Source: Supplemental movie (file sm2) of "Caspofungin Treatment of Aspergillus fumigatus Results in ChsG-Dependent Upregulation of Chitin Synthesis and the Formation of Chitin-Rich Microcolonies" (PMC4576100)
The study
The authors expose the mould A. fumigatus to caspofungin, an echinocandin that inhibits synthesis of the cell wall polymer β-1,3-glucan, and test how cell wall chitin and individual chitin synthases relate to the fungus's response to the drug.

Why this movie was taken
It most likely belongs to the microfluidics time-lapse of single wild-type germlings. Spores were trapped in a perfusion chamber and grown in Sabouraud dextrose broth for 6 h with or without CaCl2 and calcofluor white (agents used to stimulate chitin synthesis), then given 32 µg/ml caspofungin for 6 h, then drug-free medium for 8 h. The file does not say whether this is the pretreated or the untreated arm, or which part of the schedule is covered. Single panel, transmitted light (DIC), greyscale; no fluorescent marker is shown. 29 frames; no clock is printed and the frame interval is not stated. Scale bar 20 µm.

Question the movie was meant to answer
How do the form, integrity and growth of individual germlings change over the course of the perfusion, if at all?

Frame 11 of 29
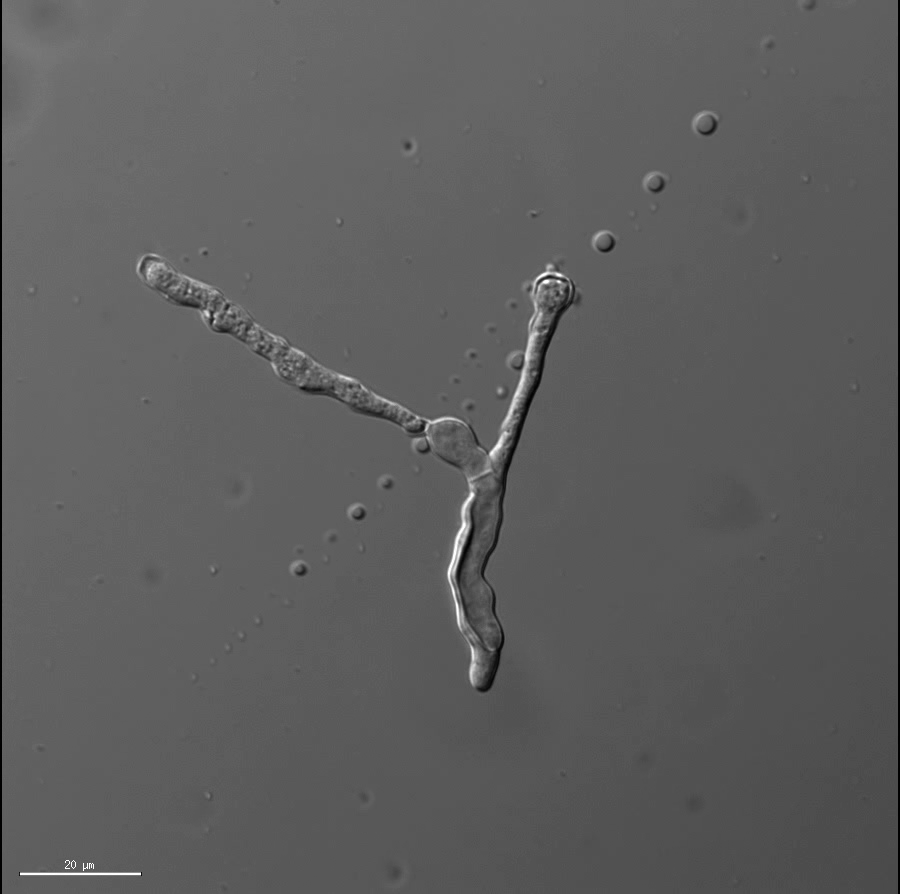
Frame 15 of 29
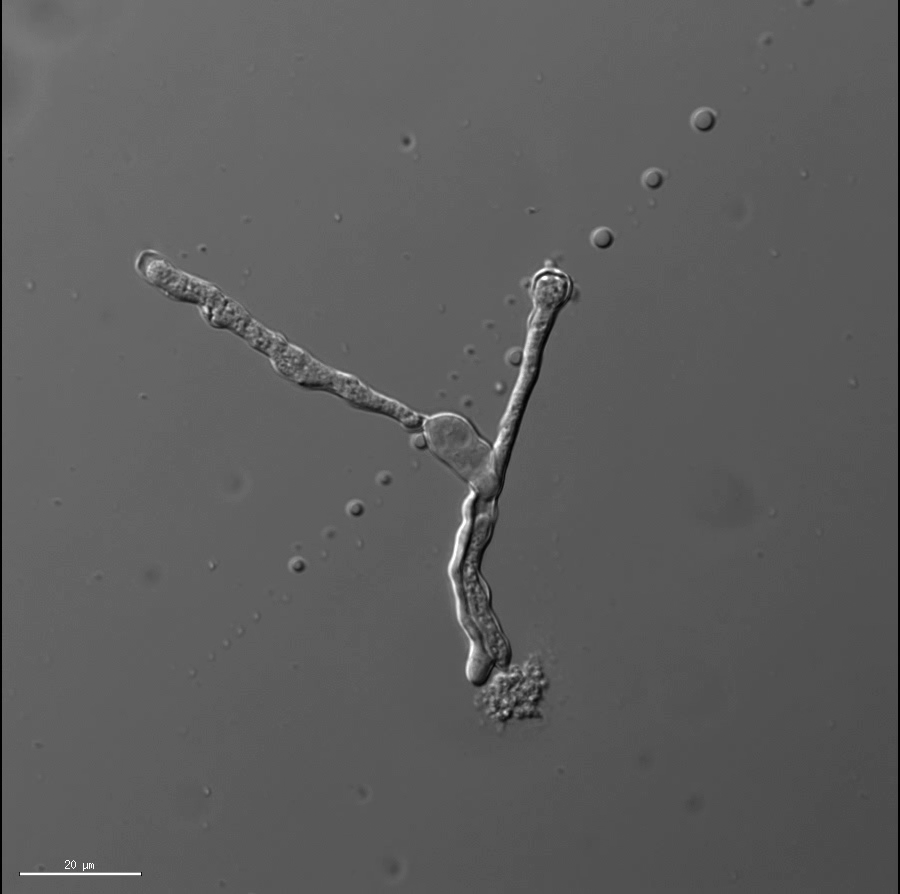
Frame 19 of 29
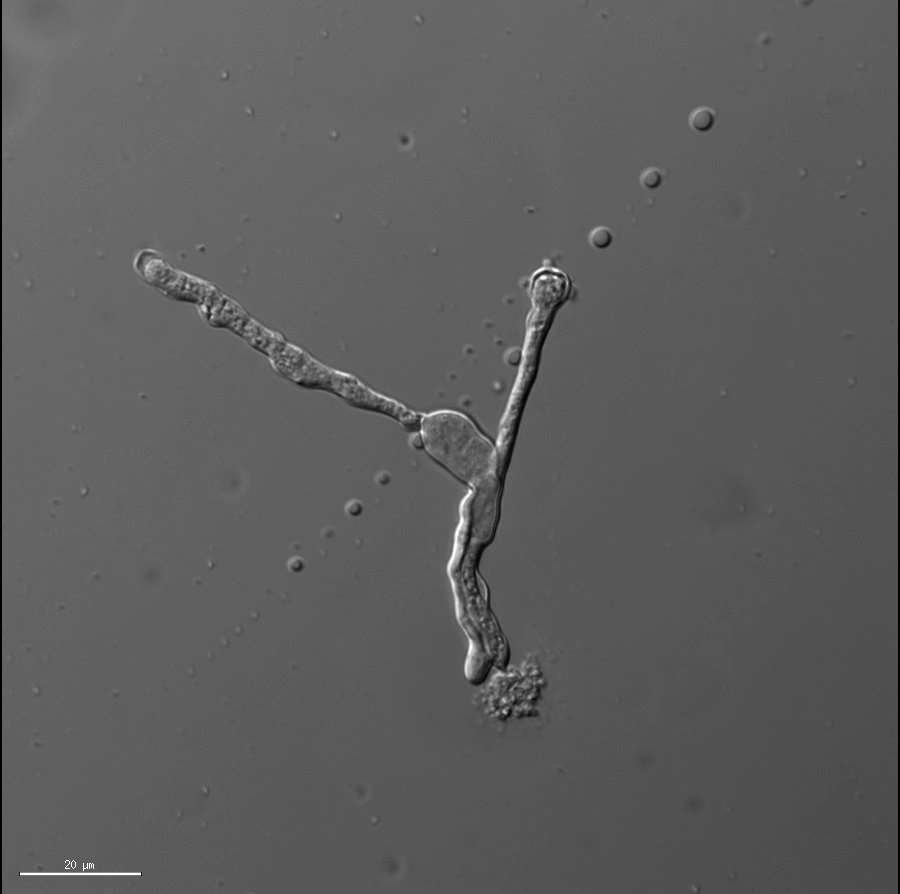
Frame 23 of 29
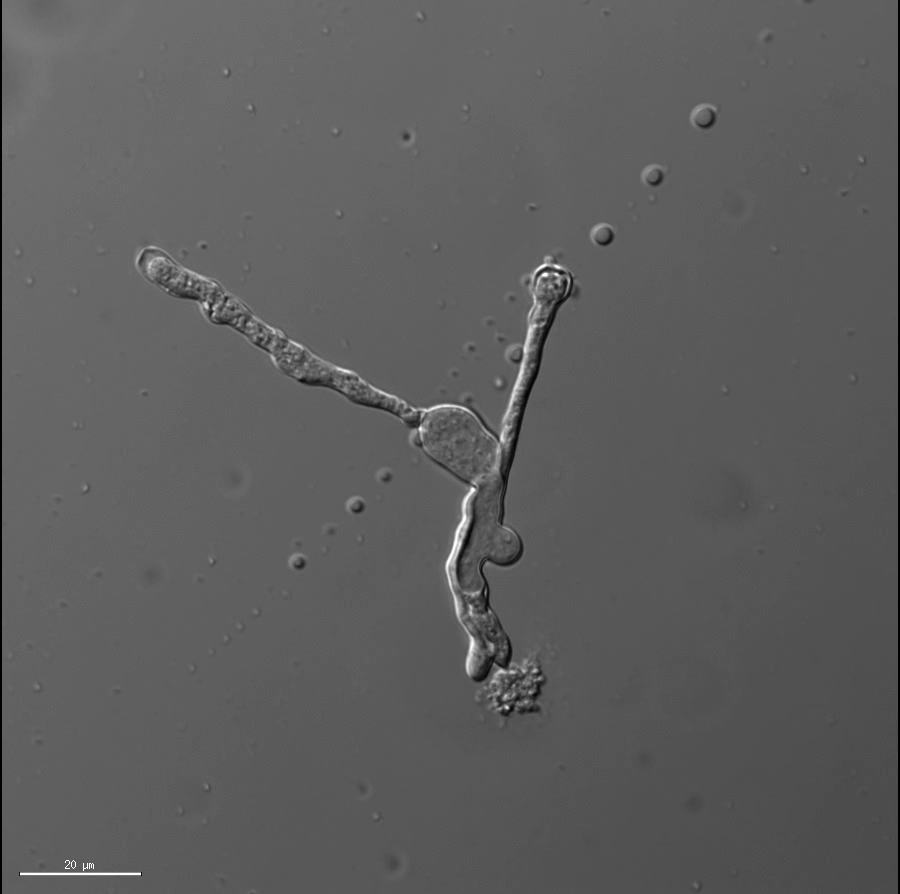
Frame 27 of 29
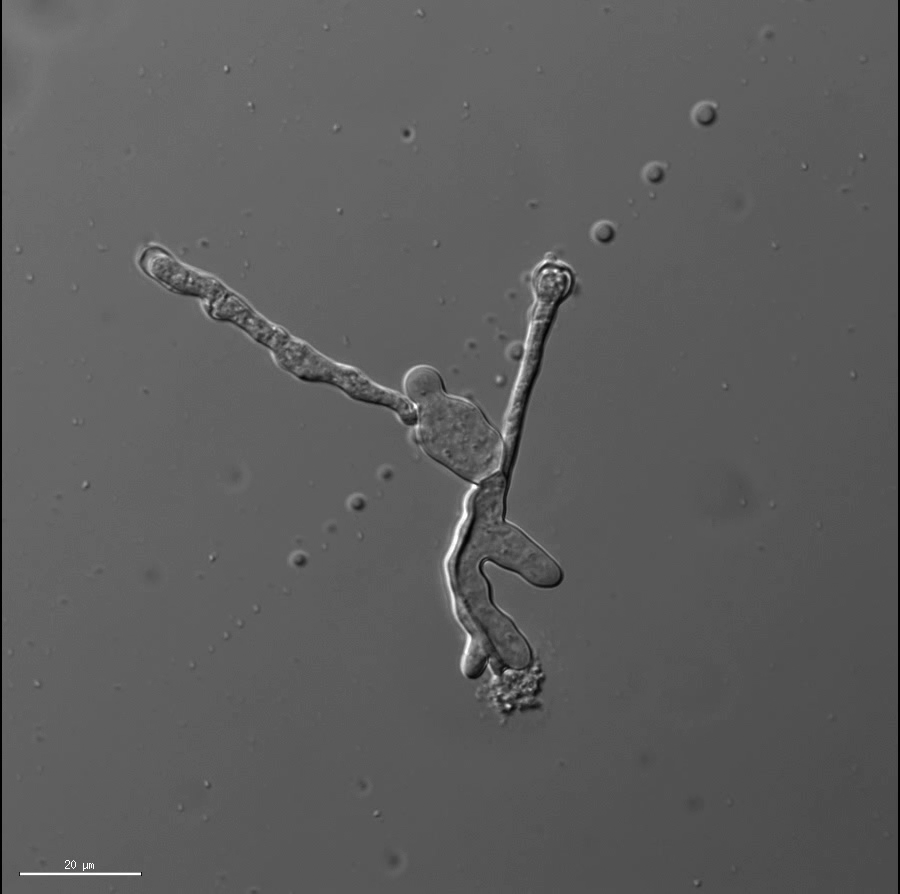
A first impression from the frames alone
The septum that stops the lysis becomes the growth face, and a sharp cross-wall later reappears at the same position. Seen: the cross-wall bows toward the emptied tube after the burst (13-14). A rounded tip then advances from this face into the dead tube (15-21), and the base looks continuous. A sharp cross-wall is visible again at about the same place from frame 24. Known: regrowth from septa into lysed compartments occurs in caspofungin-treated A. fumigatus. Unexplained is how a chitin-rich plate becomes an extending apex and whether the later wall is a new septum at a remembered site. The plate may stretch, a hypha may emerge through its pore, or new wall may be laid inside it.

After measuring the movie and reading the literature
Fungus regrows from its emergency wall, then re-walls
In two drug-treated mould cells, the cross-wall that saved the cell when its neighbouring compartment burst bulged into the dead tube, regrowth started from that face, and hours later a distinct cross-wall was visible again about 1-2 micrometres in front of where the first had stood.

No test available here can show the fate of the septal plate: the movie is single-plane DIC, with no wall stain, focal stack or electron microscopy. What follows concerns two cells.

An A. fumigatus conidium sends a germ tube into its neighbour's dead hypha (frames 4-11). At frames 10-12 a straight cross-wall closes the neck. Between frames 12 and 13 the tube bursts and the conidium survives.

The first reader's sequence is largely real. With landmarks aligned within about 1 px, the straight septum is a bright ridge at frames 10-12 and absent at 8-9. After the burst a bowed face replaces it, and a rounded front advances from that face, from about 10 px at frame 13 to 103 px at frame 21 (6 px/µm). At frame 24 a sharp wall is seen again while neighbouring objects keep their sharpness.

Two corrections follow. The later wall is 12 px, or 2.0 µm, distal to the first (about 1.5 µm after allowing for local wall movement), so it is not the same place and no remembered site is needed. And the base is not empty in between: a weak band persists through frames 15-23 and its best-fit position drifts almost continuously from the old plate towards the later wall. That counts against a clean disappearance. The old plate or its collar may have been carried forward and thickened; I give this about 30%, against about 60% for a new septum at the neck.

The companion movie sm1 repeats the order of events in one cell: straight septum, burst, convex face, invasion of the dead compartment, and a second cross-wall about 1-1.6 µm distal. Its second wall is faint and a weaker line also persists before it. A second sm1 septum bows, but its own cell then dies and the bow stays frozen. Thus three septa examined bowed, two of three regrew, and both of those later showed a second wall. I did not survey every septum in sm1, and the other two movies are too coarse.

One-sided turgor is the likely cause of bowing, by inference. Splitting of the septum is possible, but a cast of shrunken cytoplasm explains the withdrawn caps equally well.

The source paper's Fig. 1B is this movie and already labels both the intrahyphal hypha and the later 'newly formed septum'. Regrowth from septa is also described in PMC12884456 and PMC8376064; the key 2017 paper could not be opened. By Fig. 1B timing, regrowth followed drug removal. What is left is modest: a sharp cross-wall line lost and seen again 1-2 µm further forward, in two cells.

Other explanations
A. The old plate or its collar persists, stretched or pierced, moves forward and is later thickened or plugged: about 30%. For: weak band and near-continuous drift, faint line in sm1, same tilt. Against: tip fills the tube width at f15-17 with no narrow peg seen; contrast more than doubles between f23 and f24. A peg between frames would be missed.
B. Focus or contrast change hides a constant septum: about 3%. Against: steady sharpness, displacement.
C. Tip arises beside the septum: about 3%. Against: f13-15 show the advancing face spanning the neck.
D. A remembered septation site: about 4%. Against: displaced in 2 of 2 cells; neck geometry suffices.
E. (for the first step; compatible with the above) The septum splits and only the living-side layer bows: cannot be excluded. A capped plate withdraws with the remains (flat at two sm1 sites, rounded in main f13), but a cast of retracted cytoplasm fits equally well, and the rounded cap in the main movie speaks against a plate.

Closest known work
Nearest opened: PMC4576100 (source): same cells, intrahyphal growth and new septum marked. PMC12884456 (passages read): under caspofungin an intrahyphal tip 'originates from the apical septum and continues within the lysed apical compartment'; also retrograde growth from a branch septum, and septum formation 2 h later in resuscitated compartments. Same: the septum as start of regrowth. Left as new: only the bowing, the loss of the sharp line and the 1-2 µm forward displacement of the later wall, in 2 cells.
PMC8376064 (passages read): states that intrahyphal hyphae can develop from existing septa after tip lysis.
PMC5610538 (2017, regenerative intrahyphal growth): could not be opened; it may hold this detail.
PMC13321839 (word search): only cites that work. PMC5472186 (word search): no match. PMC3334906, PMC11069582: not opened.

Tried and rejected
Rejected: focus change, drift, exact same-site return, side origin, a wholly featureless base (weak band), and my own first wording that nothing comparable remains in sm1 between the walls (a faint ridge does). Limits: the straight-line search is weak on curved plates and went off-angle at f22; kymograph fronts were read by eye. Literature searches for septum bowing or splitting found nothing closer, but they cover titles and abstracts only.

